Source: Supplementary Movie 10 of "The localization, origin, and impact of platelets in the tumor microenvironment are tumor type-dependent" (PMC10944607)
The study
The authors compare two mouse tumors, B16F1 melanoma and AT-3 mammary tumors. They examine where platelets are found in each and what happens to the tumors when platelet counts are very low.

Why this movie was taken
It is part of the intravital description of platelets in tumors of mice with normal platelets. A wild-type mouse carrying a B16F1 tumor in the dorsal skin was injected intravenously with fluorescent antibodies and filmed through a dorsal skinfold chamber. Red is GPIX, a platelet surface marker; green is Gr-1, used here to mark neutrophils. No separate vessel or tumor-cell marker is listed. There is one panel. The white arrow was added by the authors. The printed clock runs from 00:00 to 09:16, read as min:s; with 557 frames this fits 1 s per frame, though only about half the frames are distinct. Scale bar 20 µm.

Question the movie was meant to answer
How do platelets and Gr-1-positive cells behave in the microcirculation of a living B16F1 tumor, and do they interact?

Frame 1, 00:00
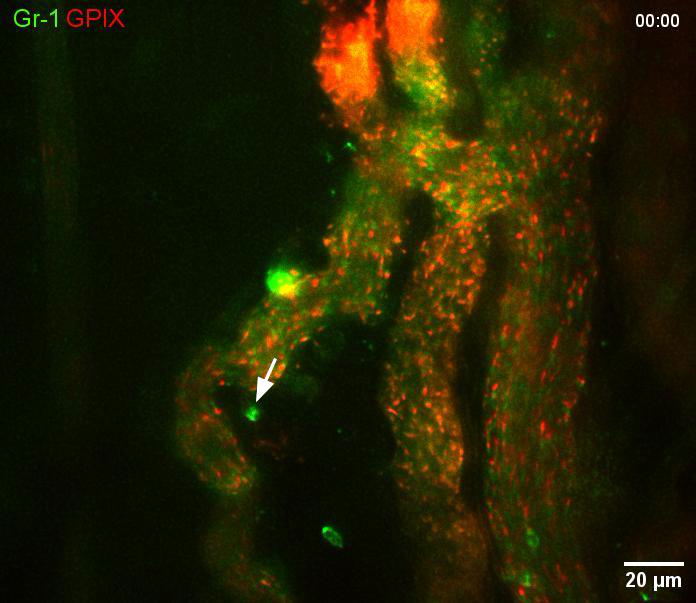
The microcirculation of a living B16F1 melanoma is seen here through what its blood carries. No vessel wall is labelled, but GPIX-bearing platelets and a faint haze, probably antibody free in plasma, fill wide, irregular channels about 20–30 µm across that branch and join. In healthy microvessels, platelets pass quickly as single cells over a non-adhesive endothelium, while neutrophils roll, arrest and crawl out only where the endothelium is activated. Tumor vessels are often leaky, tortuous and slowly perfused, which favours contact between the two cell types. The movie asks whether that happens here.

Most platelets are separate. Those in the widest channel look drawn out along its axis, which suggests flow, while the rounder ones in the neighbouring channel may be moving slowly or be attached; a single frame cannot tell. At the upper junction, two vessel segments are packed with GPIX signal, as in platelet thrombi or stagnant, platelet-rich blood. One round Gr-1-positive cell, about 11 µm, sits at the edge of a side branch with GPIX signal overlapping its vessel-facing side, so platelets may be attached or merely lie above or below it. Two smaller Gr-1-positive bodies lie outside the filled channels: the arrowed one, about 5 µm, perhaps part of an extravasated cell, and an oval one near the lower side branch with a bright Gr-1 spot at the end facing the junction, a polarized shape that suggests a crawling neutrophil.

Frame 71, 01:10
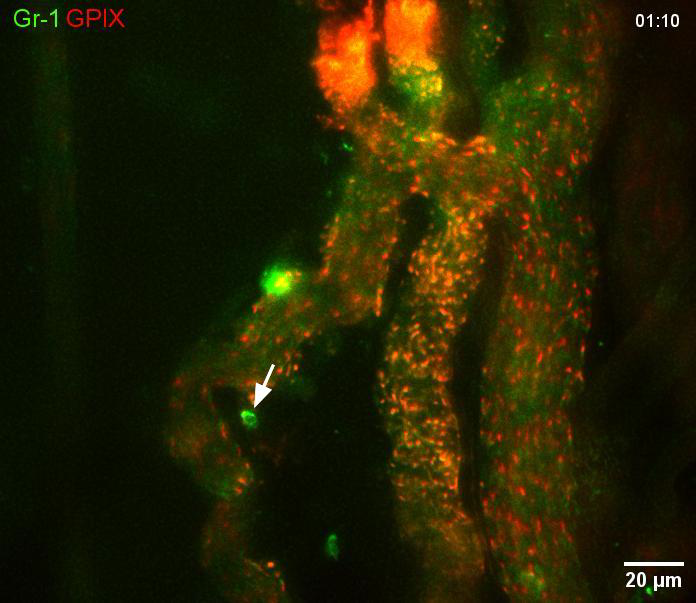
The tumor circulation runs at very different speeds in neighbouring channels. In the widest channel the platelets in view are replaced completely every second, as in brisk flow. In the middle channel, platelets can be followed from second to second: they slide along as one column at up to about 2 µm/s, advancing some 45 µm away from the junction in 70 s with only brief backward steps. The channel fills more densely as the column moves, while the side branch carries somewhat fewer platelets. Slow, shared movement of separate platelets means sluggish plasma and low shear rather than a thrombus fixed to the wall. The two packed GPIX masses upstream of the junction keep their outlines and inner pattern, so they are stationary, as thrombi or trapped blood would be.

The round Gr-1-positive cell, a probable neutrophil, holds its place at the side-branch margin, so it is arrested rather than circulating; whether it sits inside or outside the wall remains unclear. GPIX covers about half of it throughout, but the pattern is largely new each second, much as in the flowing vessel beside it. Most of this overlap is therefore passing platelets or contacts of a second or less, not one attached clump.

The oval Gr-1-positive cell near the lower side branch straightens and begins to shift away from the junction, its bright spot trailing. The arrowed body changes shape without clear travel beyond the tissue shift.

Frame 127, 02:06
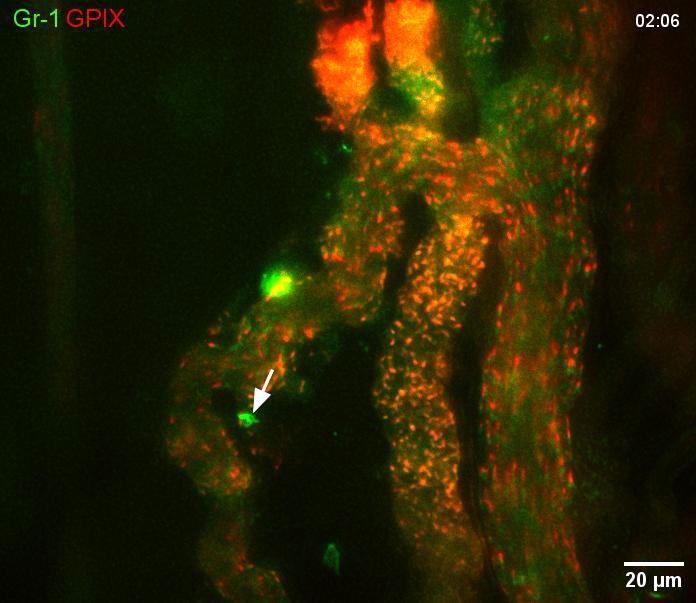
Blood in the widest channel comes partly from the vessel above the junction and runs fast: two round Gr-1-positive cells, probably neutrophils, enter from there at 01:51 and 01:54 and sweep down the channel, first at about 15–25 µm/s and then at 50–70 µm/s, without stopping. Their passage shows that most of this endothelium does not hold Gr-1-positive cells.

The middle channel is far slower. Its platelet column moves another 20 µm or so away from the junction, but now steps backward about a quarter of the time, and platelets pack its mouth densely from about 01:15 onward. They keep their separate outlines and move together, so slow-flow crowding, perhaps with weak adhesion, fits better than a firm thrombus. The upstream packed masses persist.

The arrested Gr-1-positive cell stays in place. GPIX signal on it changes from second to second, covering roughly half or a little more of the cell; the broad band at 02:06 is one of many brief patterns. Repeated, short-lived platelet contacts with a cell facing the bloodstream would look like this, and in other systems P-selectin–PSGL-1 bonds support such contacts, but platelets passing above or below the cell remain possible.

The oval Gr-1-positive cell near the lower side branch keeps creeping away from the junction with its bright spot behind, while the arrowed body reshapes without clear travel.

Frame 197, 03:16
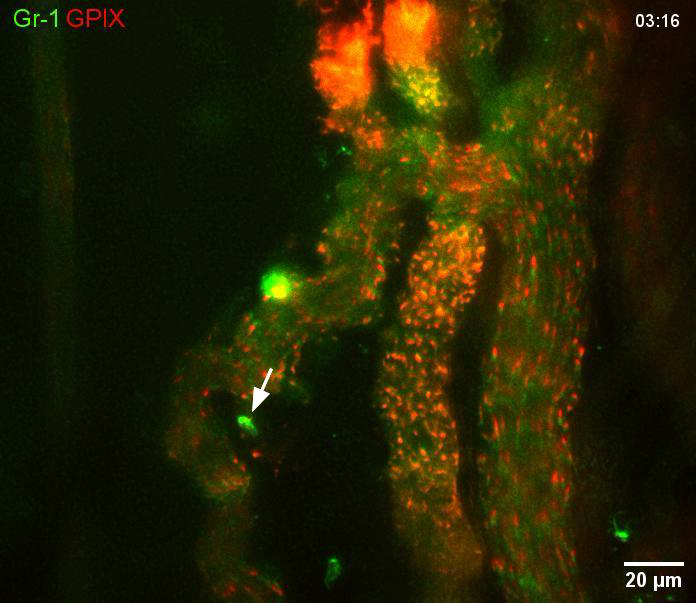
The middle channel almost stops exchanging blood with the junction that feeds it. Its platelets shuttle back and forth together at up to about 2 µm/s, but their net advance over 70 s is only about 4 µm. At the junction, by contrast, platelets are streaked from about 02:29 to 02:41, some bending into the widest channel, where they are replaced every second. Opposing pressures at the two ends of the middle channel, or a downstream block with elastic walls upstream, could leave such a column oscillating in place. Individual platelets remain distinct, so loose crowding in low shear fits better than a thrombus. The side branch carries fewer platelets from about 02:40.

The arrested Gr-1-positive cell keeps a fluctuating GPIX overlap over a little more than half its area. The compact patch about 4 µm wide at 03:16 is one passing pattern among many, so it does not show a longer-lasting contact.

A small Gr-1-positive cell appears beside the lower widest channel from about 02:53. It brightens in place with a round outline around a brighter part, more like a cell coming into focus than one seen leaving the vessel. The oval cell near the lower side branch continues to creep away from the junction, and the arrowed body reshapes without clear travel.

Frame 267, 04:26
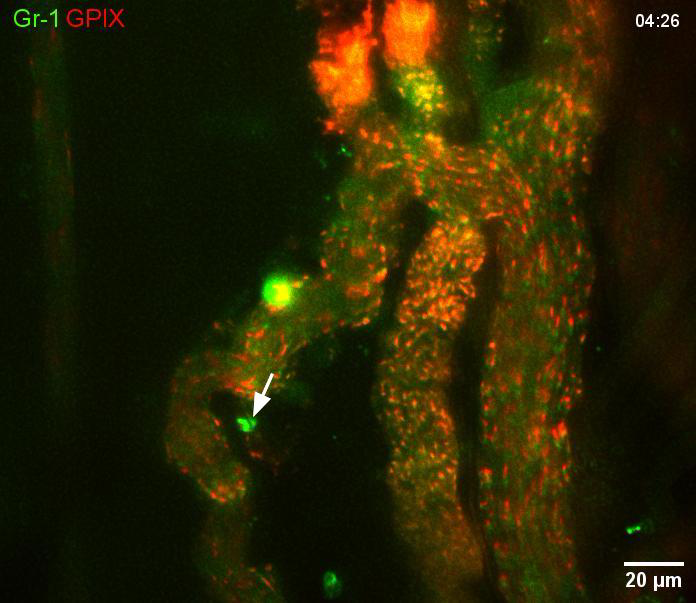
A Gr-1-positive cell rolls along the wall of the widest channel. It enters along the far wall at 03:24, drops from about 14 µm/s to 1–2 µm/s between 03:27 and 03:30, jumps about 25 µm in one second, slows again, and leaves at 03:36 after about 145 µm. Such jerky travel, close to the wall and well below the 50–70 µm/s of cells carried freely here, is expected when adhesive bonds form and break under shear. GPIX spots touch it for single seconds only, so no platelet visibly stays aboard.

The middle channel's platelets still slide to and fro as one column, backward in about a third of the seconds, with a net advance of only about 6–11 µm. From 03:28 to 04:26 streaked platelets repeatedly bend past its mouth into the widest channel, so the junction separates fast from nearly stagnant blood without sealing the slow channel.

The arrested cell stays put. Its GPIX overlap fluctuates but grows on average to about 70% of its area by 04:26, consistent with more platelets exchanging there, though depth overlap remains possible.

The Gr-1-positive cell beside the lower widest channel changes from compact to stretched and shifts about 4 µm away from the vessel, beyond tissue drift, so it is probably a living extravascular cell. The oval cell near the lower side branch has by now crept about 12 µm away from the junction since the start, then rounds up. The arrowed body only reshapes.

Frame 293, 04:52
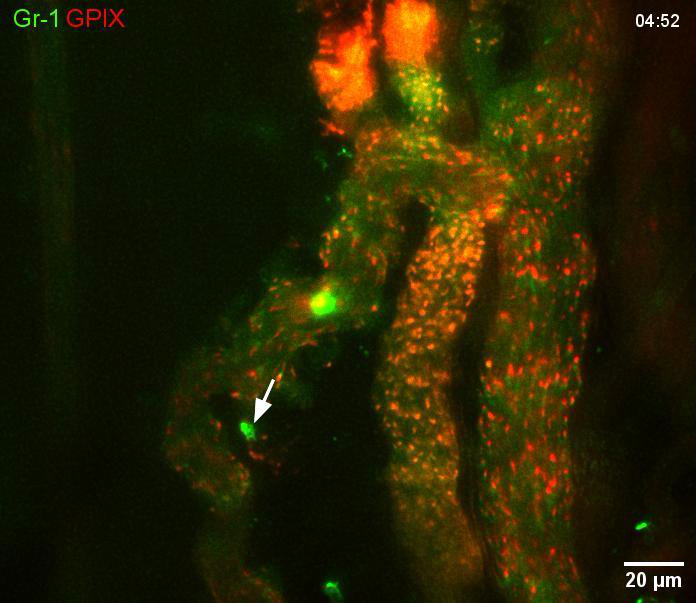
The Gr-1-positive cell that had been held at the side-branch margin for nearly five minutes lets go. It is still in place at 04:50, shifts about 4 µm by 04:51, and by 04:52 sits about 16 µm toward the junction, within the platelet-filled lumen. It has reached roughly 12 µm/s within two seconds, far faster than neutrophil crawling, so the cell was probably adherent on the luminal side and is now rolling or carried by blood. This largely settles the inside-or-outside question: arrest was reversible and did not end in extravasation here. Wall bonds probably gave way to shear, though their identity is not shown.

GPIX covers about 70% of the cell in its last attached seconds and is still on its trailing side at 04:52, with a diffuse GPIX patch behind. Shared movement favours some attached platelets over mere depth overlap, although replacement between seconds remains possible.

The middle channel's platelet column advances about 10 µm away from the junction over the interval, still with backward steps, so its crowd shifts as a whole rather than breaking up. The arrowed body moves no more than about 2 µm.

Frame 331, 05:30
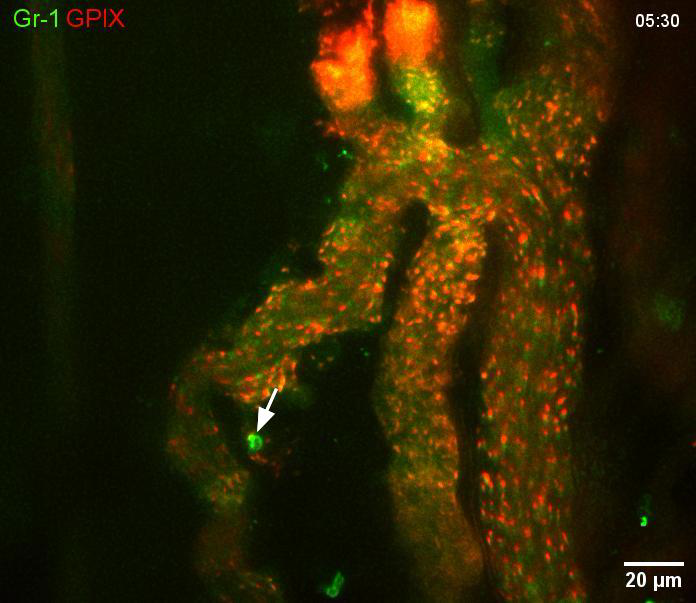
The freed Gr-1-positive cell leaves through the widest channel with GPIX signal aboard. It can be followed every second: up the side branch at about 17–20 µm/s, across the junction at 04:55–04:56, then down the widest channel at 32 and about 55 µm/s, and it is gone by 04:59. GPIX lies on its trailing side at 04:53–04:54 and again at 04:57–04:58, even where few free platelets surround it, which makes true platelet attachment likelier than depth overlap. Its acceleration fits a cell carried from slower into faster blood. The route also shows that the side branch feeds the junction. Only individual platelets remain at the old arrest site, passing or resting along the wall.

The arrowed Gr-1-positive cell starts to creep, about 4 µm by 05:30, while nearby vessels hold still. A GPIX patch appears on it at 05:12 and stays at the pole away from its heading to 05:30. Unlike the flickering overlap on the arrested cell, this signal persists and moves with the cell, as a platelet or platelet fragment attached to the rear of a migrating neutrophil would; one lying just above or below remains possible. In polarized neutrophils, PSGL-1, a receptor for platelet P-selectin, gathers in the rear uropod (PMC2671458), but no bond is imaged here.

The middle channel's column oscillates with little net movement, about 5 µm.

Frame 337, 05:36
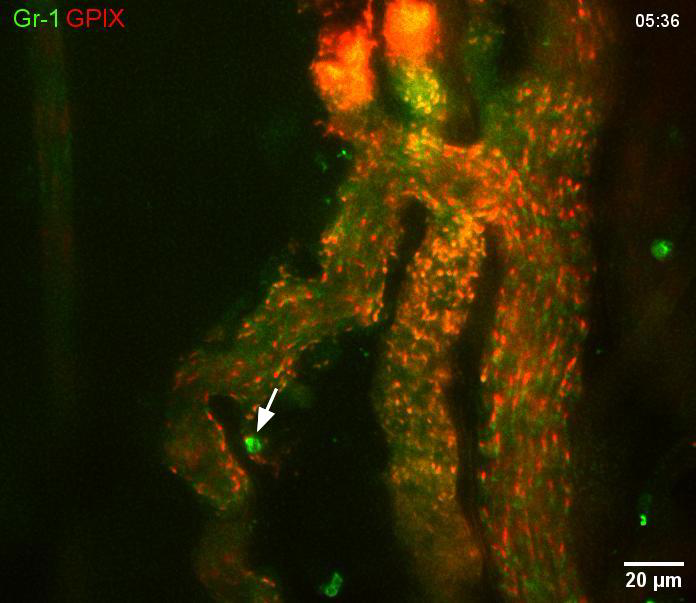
A second Gr-1-positive cell, probably a neutrophil, rolls through a faint, GPIX-hazy strip beside the widest channel, probably a deeper vessel. At 05:30 it is a diffuse patch; by 05:36 it has travelled about 20 µm and sharpened into a round cell, so it may be rising toward the imaged plane. An average of 3–4 µm/s is far above interstitial crawling (usually about 0.1–0.3 µm/s), which favours wall-tethered rolling or very slow flow. It covers most of that distance in the first three seconds and then slows, as forming adhesive bonds or weakening flow would produce. It moves opposite to the cell freed earlier, suggesting countercurrent flow in the neighbouring vessel. No clear GPIX cap accompanies it, so visible platelet attachment is not needed for this motion.

Platelets again stream densely from the junction into the widest channel, lengthening into streaks by 05:36. The middle channel's column turns around: it slides about 5 µm back toward the junction in these six seconds, so the pressure difference along this channel has reversed. The arrowed cell becomes compact again without clear travel and keeps its GPIX patch at the rear pole.

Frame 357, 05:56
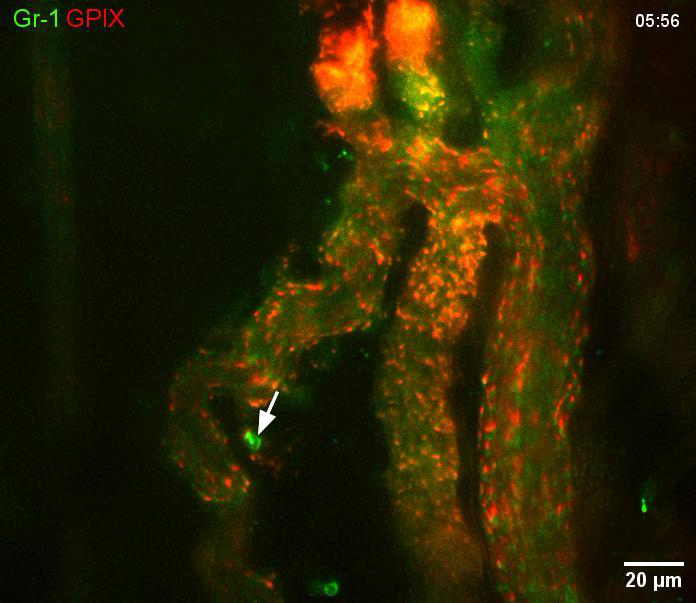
The second Gr-1-positive cell keeps travelling through the probable deeper vessel, without arresting. It covers about 6 µm by 05:39, another 12 µm by 05:43 and nearly 20 µm by 05:46, then fades and is lost by about 05:50, probably by leaving the imaged plane. Its slowing at 05:36 was therefore temporary. This uneven pace, mostly 2–5 µm/s with one jump of about 11 µm in a second, fits rolling on short-lived bonds, though fluctuating slow flow could do the same. Faint GPIX signal later in the strip supports its being a perfused vessel, and still no clear platelet cap travels with the cell.

In the widest channel, blood arriving from above the junction becomes platelet-poor. By 05:56 platelets from the junction line the near side while the far side is sparser, so the two streams probably run side by side with little mixing, as expected of laminar flow. The middle channel's column keeps sliding back toward the junction, about 14 µm in 20 s, without breaking into separate clumps, so its sharp downstream edge is the end of a moving column rather than a fixed trap.

The arrowed cell reshapes from compact to irregular without clear travel. Its GPIX patch stays at the rear pole, now for more than 40 s, while platelets in the neighbouring vessel are replaced every second.

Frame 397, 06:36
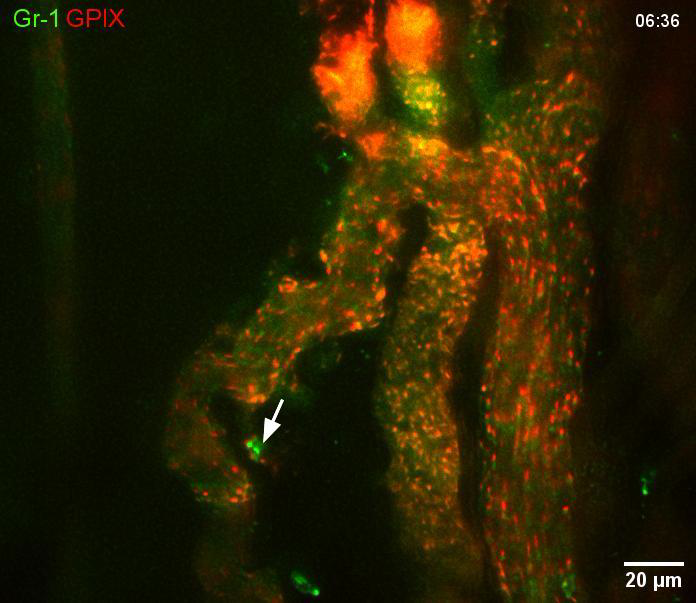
Three Gr-1-positive cells outside the filled channels, probably neutrophils, are crawling through the tumor tissue. The one between the lower side branch and middle channel elongates and advances about 6 µm toward the side branch in 40 s, with a bright Gr-1 spot at its trailing end. That 0.15 µm/s matches tumor neutrophils elsewhere (8.8 µm/min; PMC6603174). The cell beside the lower widest channel moves about 6 µm along that vessel and becomes speckled, while the arrowed cell breaks into bright spots and creeps about 3 µm. Their different headings, with vessel walls steady, argue against tissue drift. When they left the blood is not shown.

The arrowed cell carries its GPIX patch at the rear pole throughout, which supports attachment; the cell near the lower side branch shows no GPIX, so migration does not require it.

Blood arriving from above the junction regains some platelets by 06:16, so the earlier scarcity was temporary. The middle channel's column slides a further 17–27 µm back toward the junction and thins near its mouth, as expected if it is being pushed out from its far end. A ring-like GPIX cluster about 6 µm across at the side-branch wall by 06:36 is probably a few platelets briefly gathered there.

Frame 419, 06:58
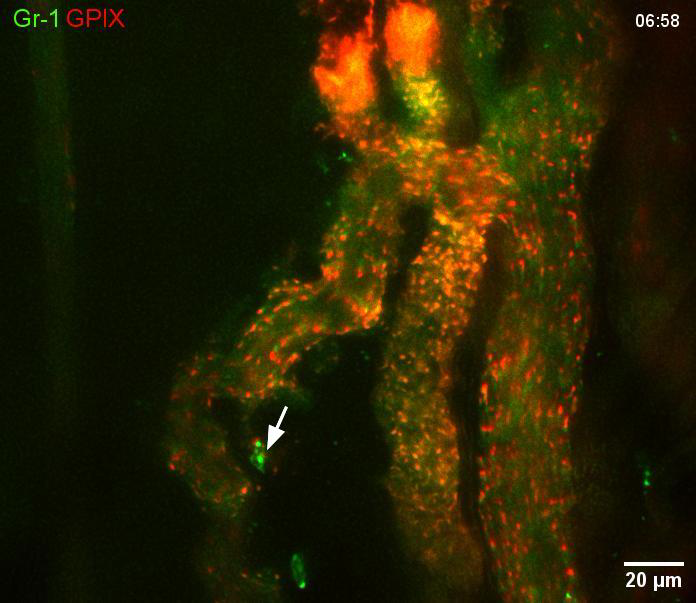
Gr-1-positive cells, probably neutrophils, keep migrating in the tissue between vessels while most platelets stay in the blood. The cell near the lower side branch turns from oblique to upright, parallel to the vessel, moving about 4–5 µm in 22 s. A bright Gr-1 spot marks its lower end, opposite its new heading; this may be a trailing uropod. It carries no GPIX. The arrowed cell's bright spots line up as it creeps about 3 µm away from the side branch, and its GPIX patch stays at the trailing end, the place where a platelet held by the uropod would ride. Nearby structures hold still, so active movement fits better than drift.

Blood in the widest channel again turns platelet-poor in its upper part by 06:58, while its lower part still carries platelets. Supply therefore probably comes in pulses as flow from the two feeders varies. The middle channel's column stops its backward slide and turns forward again, about 4 µm away from the junction. The side-branch ring has been replaced by separate platelets in file, supporting brief gathering, and a compact clump at the foot of one packed mass also breaks into individual platelets, so its lower margin is not fixed.

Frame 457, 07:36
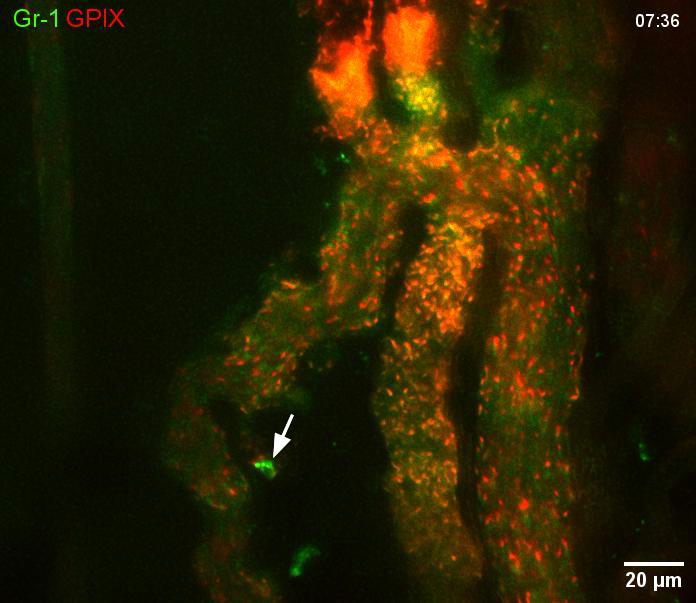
The tissue Gr-1-positive cells, probably neutrophils, keep migrating, each with its own shape change. The cell beside the lower widest channel advances about 8 µm toward the junction in 38 s, roughly 0.2 µm/s and opposite to blood flow in that channel, so it moves under its own power. The arrowed cell contracts from an upright row of spots into a compact, sideways body by about 07:17 and shifts about 4 µm. Its GPIX patch swings to the new rear as the cell turns, so the signal follows the cell's polarity, which depth overlap with fixed tissue would not do. The cell near the lower side branch moves about 5 µm in the direction of the junction, then extends a blunt, probably protrusive front obliquely toward the middle channel from 07:30; it shows no GPIX.

In the blood, the files of platelets along the side-branch wall are replaced by scattered ones, so those contacts were brief. Blood from above the junction carries a few more platelets around 07:04 but is platelet-poor again from about 07:20. The middle channel's column now runs forward, about 16 µm away from the junction and at up to 2 µm/s, so the lengthening crowd and its sharp front at 07:36 are one slow pulse of packed but still separate platelets rather than a thrombus.

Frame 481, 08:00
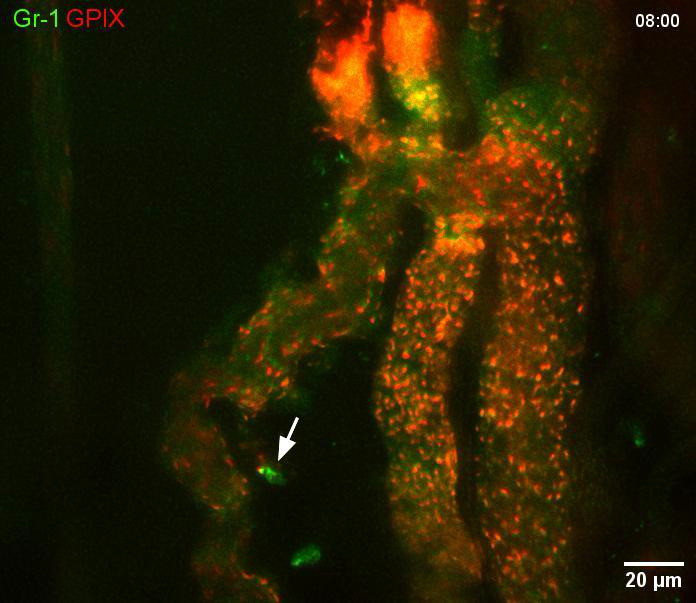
Flow in the widest channel slows without stopping. At 07:40–07:44 its platelets are stretched into streaks along the vessel, as in brisk flow, but by 07:56–08:04 they are shorter, rounder and densely packed across the whole width. Even so, no platelet stays in place from one second to the next, so this is slower flow rather than a pause. The upper part, platelet-poor until 07:56, fills too. Platelets stay separate, so a drop in driving pressure or a rise in downstream resistance fits better than aggregation.

In the middle channel, the column runs away from the junction by about 15–25 µm, at times at 2–3 µm/s, then stalls from about 07:50. A tight GPIX cluster forms at the mouth by 07:52 and persists to 08:00, as platelets entering behind a stalled column would.

In the tissue, the Gr-1-positive cell beside the widest channel advances about 4–5 µm toward the junction, and the arrowed cell shifts about 2–3 µm with its GPIX patch still at the rear and at its brightest around 08:00. A platelet or fragment carried by the cell now fits best, since the signal has stayed with that pole while the cell moved and turned. The lower cell retracts its blunt front, turns more crosswise and shifts about 3 µm.

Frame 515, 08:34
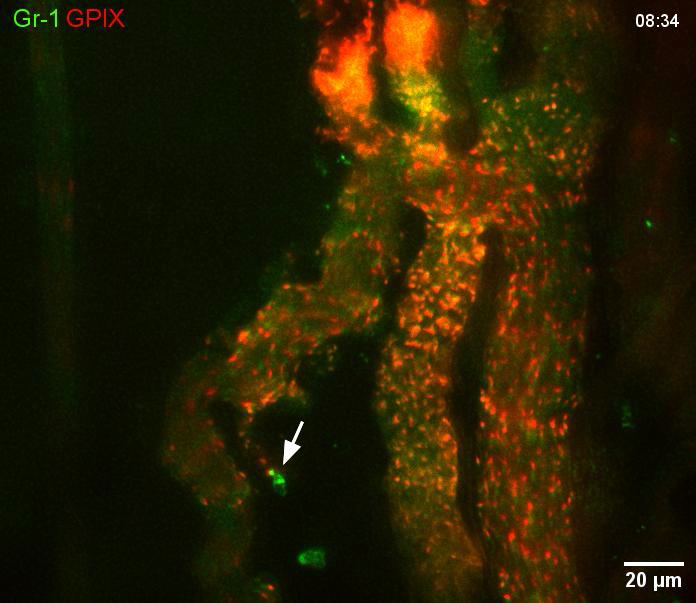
The widest channel keeps flowing but at a varying pace. Its platelets are drawn out more at 08:04–08:11 and 08:22–08:34 than between, and at 08:15–08:16 flow is slow enough to follow the platelets for a second, moving onward at about 6 µm/s. At other moments they are replaced within a second, so the channel slows and recovers but does not stand still. Fluctuating driving pressure or changing resistance downstream could do this.

The middle channel's column turns around again and slides about 10 µm back toward the junction. The tight GPIX cluster persists at its mouth until about 08:11 and loosens by 08:17, as the reversal draws platelets out of the mouth. Its platelets remain separable, so weak crowding again fits better than a consolidated thrombus.

The tissue Gr-1-positive cells keep crawling. The one beside the widest channel moves about 9 µm toward the junction, about 0.25 µm/s, and dims into speckles, perhaps leaving focus. The arrowed cell shifts about 4 µm and turns upright with the GPIX patch still on its rear tip. A file of separate GPIX spots leads from there to the side branch along the way it came. They may be platelet material left in its track, or platelets in a fine vessel that the cell follows; the patch on the cell is distinct from them because it moves.

